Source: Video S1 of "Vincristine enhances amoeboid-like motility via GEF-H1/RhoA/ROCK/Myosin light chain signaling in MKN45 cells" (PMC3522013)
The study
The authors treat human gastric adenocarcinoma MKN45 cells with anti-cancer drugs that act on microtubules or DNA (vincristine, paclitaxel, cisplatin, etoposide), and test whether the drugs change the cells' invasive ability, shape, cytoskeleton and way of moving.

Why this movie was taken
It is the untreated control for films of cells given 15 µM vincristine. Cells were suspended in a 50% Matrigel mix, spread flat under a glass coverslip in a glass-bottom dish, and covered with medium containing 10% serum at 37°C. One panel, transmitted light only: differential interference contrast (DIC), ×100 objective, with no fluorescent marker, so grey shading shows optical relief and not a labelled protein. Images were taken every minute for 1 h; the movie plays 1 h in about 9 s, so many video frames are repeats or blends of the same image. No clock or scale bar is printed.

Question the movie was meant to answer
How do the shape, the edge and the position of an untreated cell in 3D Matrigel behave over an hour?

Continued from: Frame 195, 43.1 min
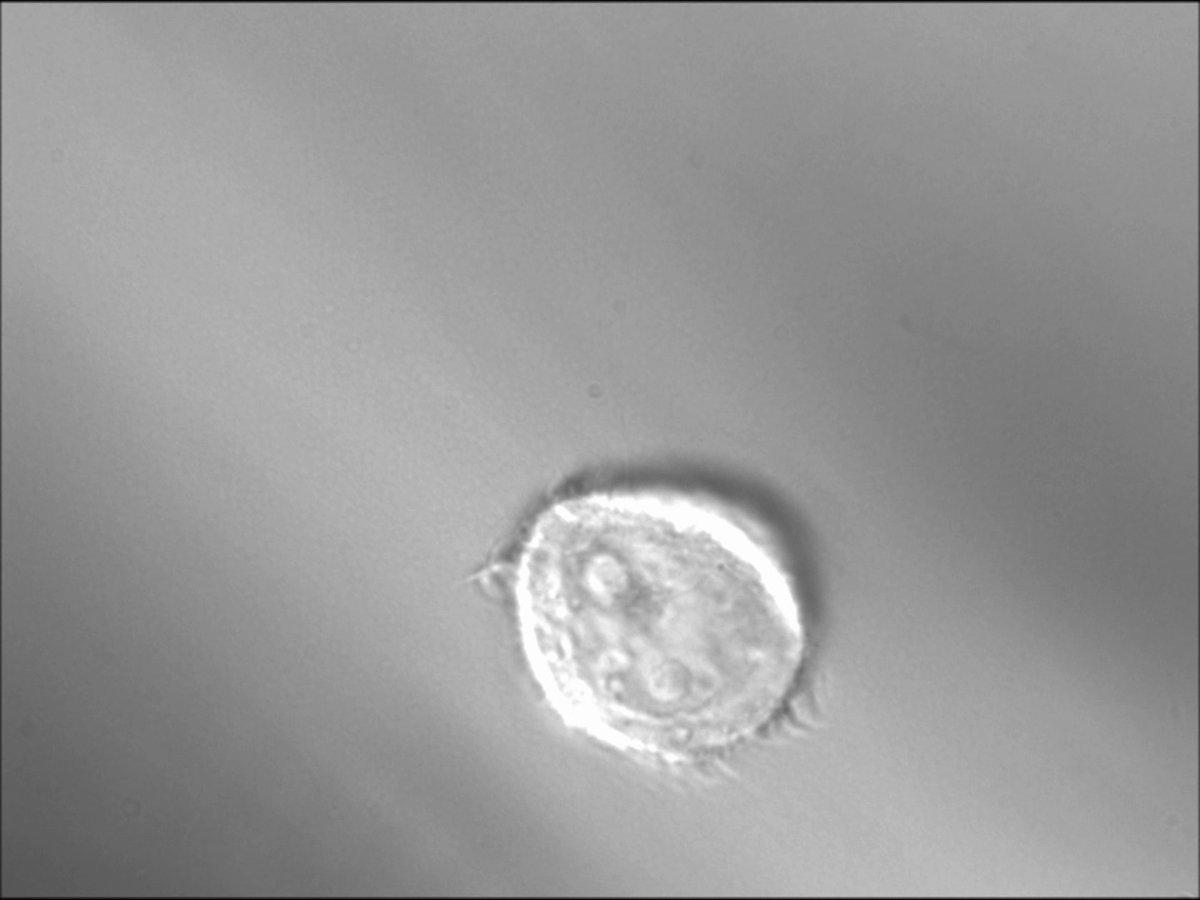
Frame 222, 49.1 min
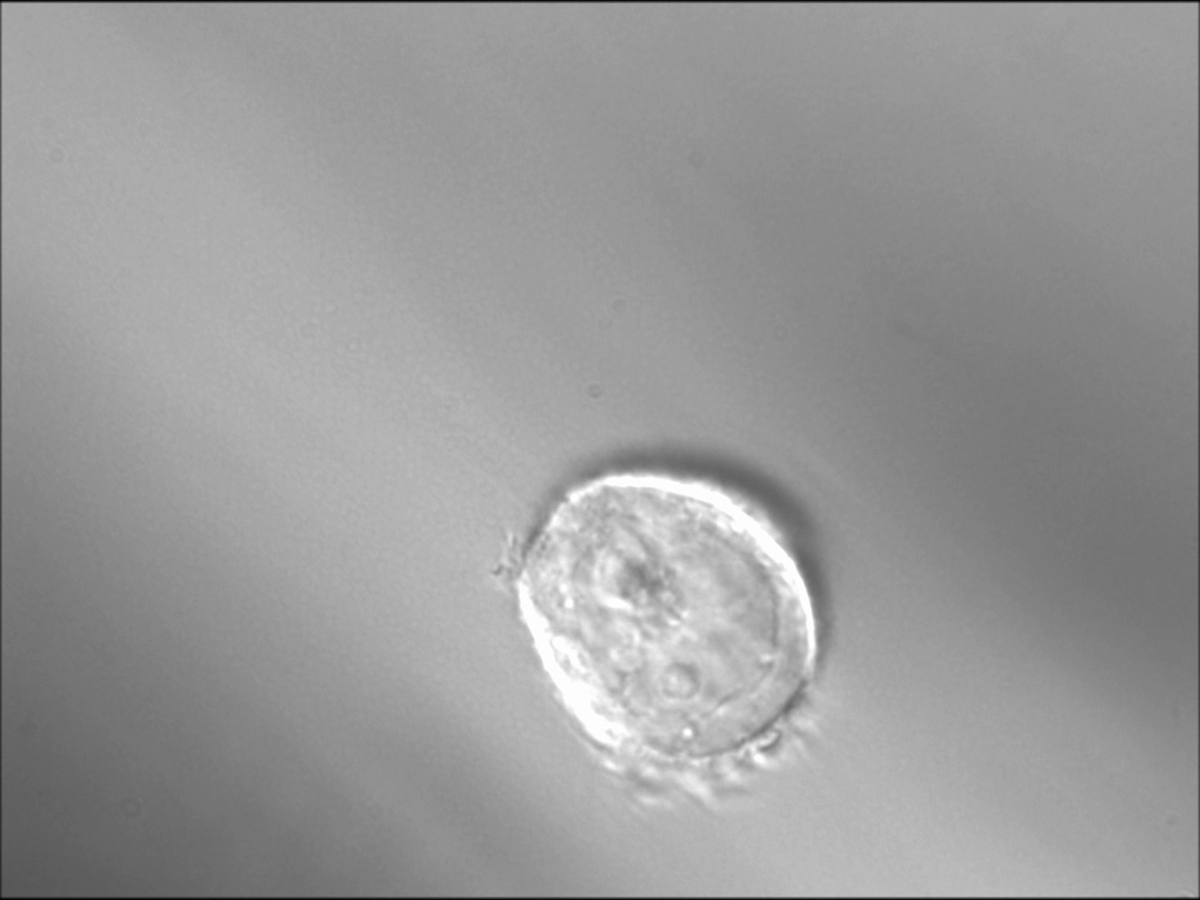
The cell stops advancing, gives back ground at the rear and puts its effort into ruffling its front. From about 44 to 47 min the rear rim retreats steadily, by roughly as much as it had gained since 39.1 min, and the nucleoli slip back slightly before recovering; over the interval they move mostly toward the flank beside the front. The gel beside the cell does not shift with them. Cortical tension at the rear may have eased, letting the body round out, although refocusing, clearest at 49.1 min, could account for part of the broadening.

At the front, the separate spikes give way from 46.2 min to a broad, ragged fringe with curled folds at 47.1 min. It reaches farthest at 48.0 min and becomes shorter and lobed by 49.1 min. The body margin behind it gains no clear ground, so actin is probably building ruffles that fold back without enough adhesion to pull the cell.

The side corner's pointed fold shrinks by 45.1 min, a thin process is out at 46.2 min, and only a small tuft remains. No long tether reappears, which favours brief protrusion there, though slack membrane remains possible.

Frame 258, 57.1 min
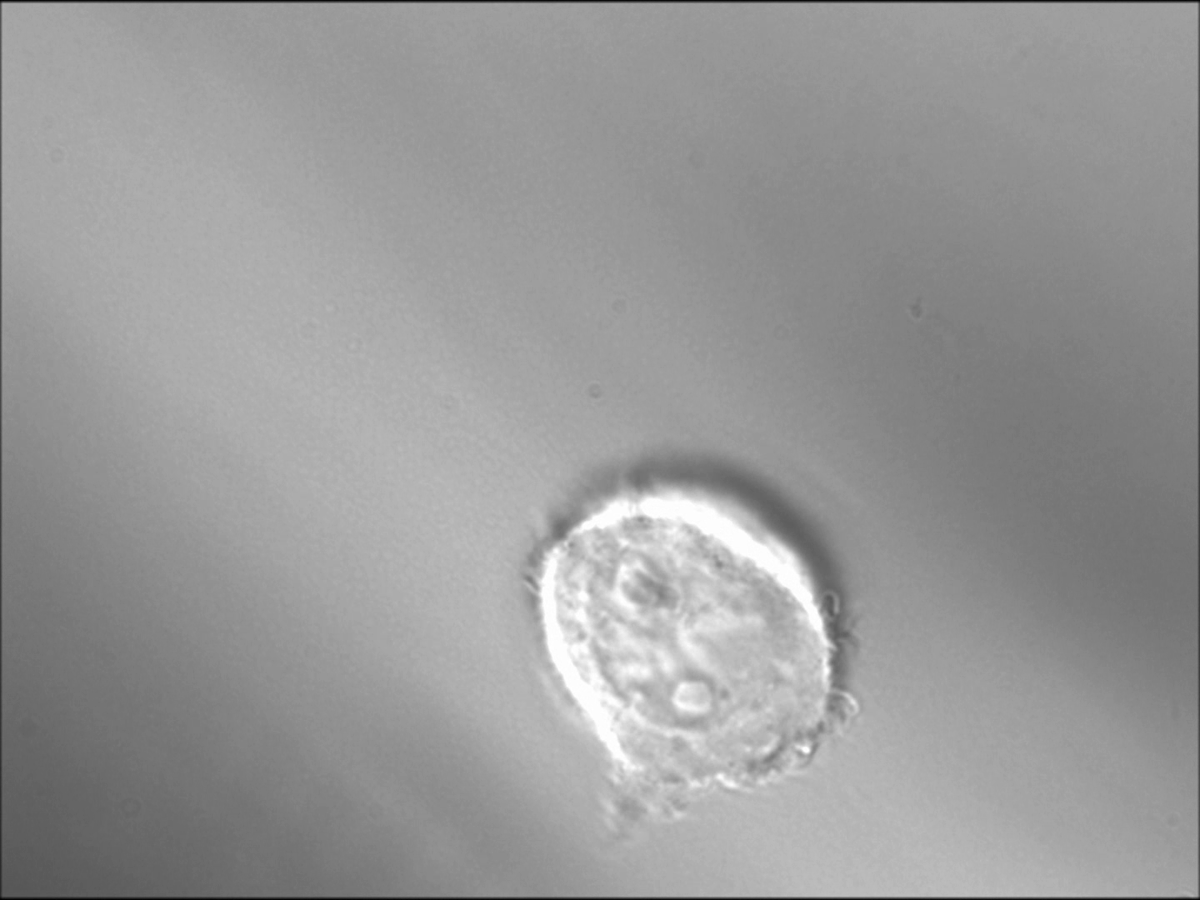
The cell takes another forward step, then slows while its front keeps ruffling. From about 50.4 to 53.1 min, the rear rim and front nucleolus move together relative to the surrounding gel, and the front body margin also gains ground. The rear thereby regains what it had given back earlier, while the nucleus reaches a new forward position. After that both nearly hold position to 55.8 min. This supports stepwise translocation, probably rear contraction coupled to temporary front traction.

From 51.8 min the front broadens at one corner, where the adjoining flank straightens and a streaked fringe reaches into the gel. Actin-driven protrusion gripping the matrix there could stretch the flank, though the streaks could instead be trailing folds. The rest of the fringe keeps folding and shortening.

The rear side corner forms a loop at 51.8 min, a thin arched process at 53.1 min and then a compact fold, favouring brief membrane remodelling over a lasting tether. At 57.1 min curled processes appear along the opposite flank, but a marked focus shift may simply have revealed them, and it also makes the apparent narrowing unreliable.

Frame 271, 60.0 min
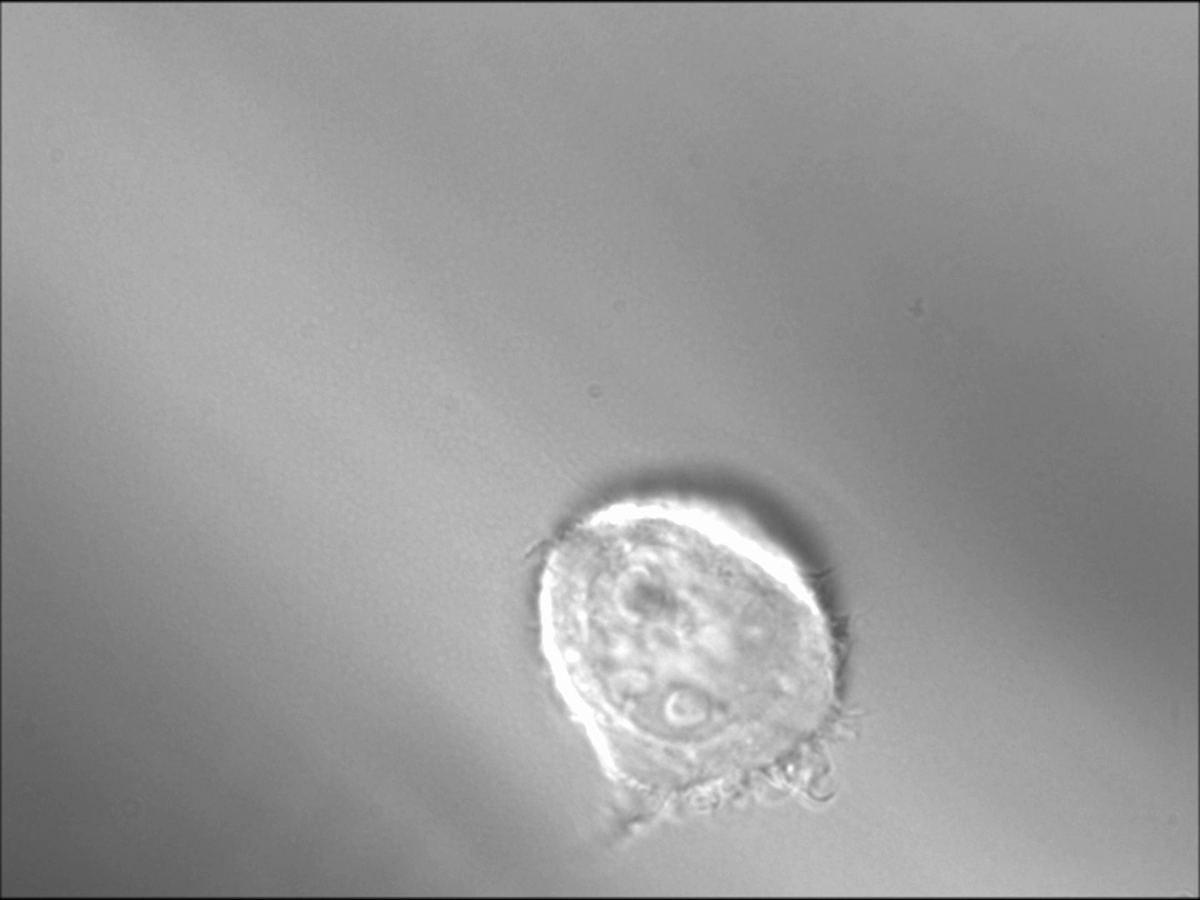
The cell ends the hour still creeping toward its front and remodelling that edge, though it gains little ground there. The rear rim and both presumed nucleoli shift slightly forward relative to the surrounding gel, while the front body margin advances less clearly. This is probably weak rear contraction, although small focus changes limit the reading.

At the front, compact folds give way to fine spikes at one corner by 58.0 min, then to curled folds by 59.1 min and larger loops by 60.0 min. Actin is probably driving ruffles that curl back without gripping the matrix. At the other corner, the streaked fringe narrows to a strand beside a straight flank, favouring a lasting attachment. The curled flank processes persist through several images before becoming short bristles, so they were real projections.

Over the hour, this untreated cell changed from tapered to rounded and moved toward its ruffled end mainly in rear-led steps, with edge activity concentrated mainly at the front.

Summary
This gastric cancer cell stays polarised in soft matrix: it ruffles mainly at one end and moves toward that end by bringing up its rear. Actin polymerisation probably builds the front folds and spikes, while actomyosin contraction probably draws in the rear; neither is labelled. The cell begins tapered, with a ruffled front and side processes (0.0 min). Its rear and nucleus come forward as the front holds or briefly withdraws (to 11.1 min), and the body lurches away from its tethered flank at 12.0 min. It keeps shortening, becoming nearly round by 33.1 min. Rear and front then advance together at 35.1–39.1 min, pause at 40.0 min and creep on to 43.1 min. The rear gives back ground to about 47 min and regains it by 53.1 min. Front ruffles, a veil (24.4 min) and spikes are repeatedly built and lost, few leading to advance. Side strands stretch, slacken and disappear as the rear passes, behaving like adhesive tethers. At 60.0 min the cell is compact and still ruffling at its front.

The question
Partly answered. Shape: the untreated cell goes from tapered to a short oval, without blebbing clearly (0.0, 11.6, 33.1, 60.0 min). Edge: folds and spikes turn over between images, mostly at one end, while rear and flanks stay smoother. Position: the presumed nucleoli move roughly one nuclear length toward the ruffled end, while a granule and fine texture in the gel beside the cell shift by less than a tenth of that, so the displacement is real; the front body margin gains about half as much, because the cell also shortens. One cell, refocusing, one-minute sampling and no scale bar prevent a reliable speed, depth or typical behaviour. The movie alone cannot show what vincristine changes; the cells in the two companion vincristine films carry rounded bulges and no comparable ruffled end, but are only two cells.

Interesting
1. Polarity outlasts shape: ruffling stays at the same end after the body rounds (33.1–60.0 min). A cortical or microtubule-based memory might hold the front, or the matrix might cue it. The observation is fairly sure, the cause unknown. Test: image F-actin, myosin and a Rac reporter, with and without vincristine.

2. The nucleus travels about its own length yet turns little: the line joining the presumed nucleoli stays within about 15° (0.0, 11.6, 33.1, 40.0, 60.0 min), its clearest turn being about 10° at 35.1–39.1 min. Cytoskeletal links might hold it, or the flattened space might. Moderately sure, since rotation in depth is hard to see. Test: label chromatin, image in 3D, and disrupt LINC complexes.

3. A sideways lurch follows a slow lean: the nucleus drifts toward the tethered flank (5.1–11.1 min), then the body jumps away from it by nearly a tenth of its length in one image step (11.6–12.0 min) while the gel stays put. Stored tension released when side adhesions fail would explain this. The movement is fairly sure, the cause a guess. Test: label adhesions and membrane, track beads in the gel, and cut a strand with a laser.

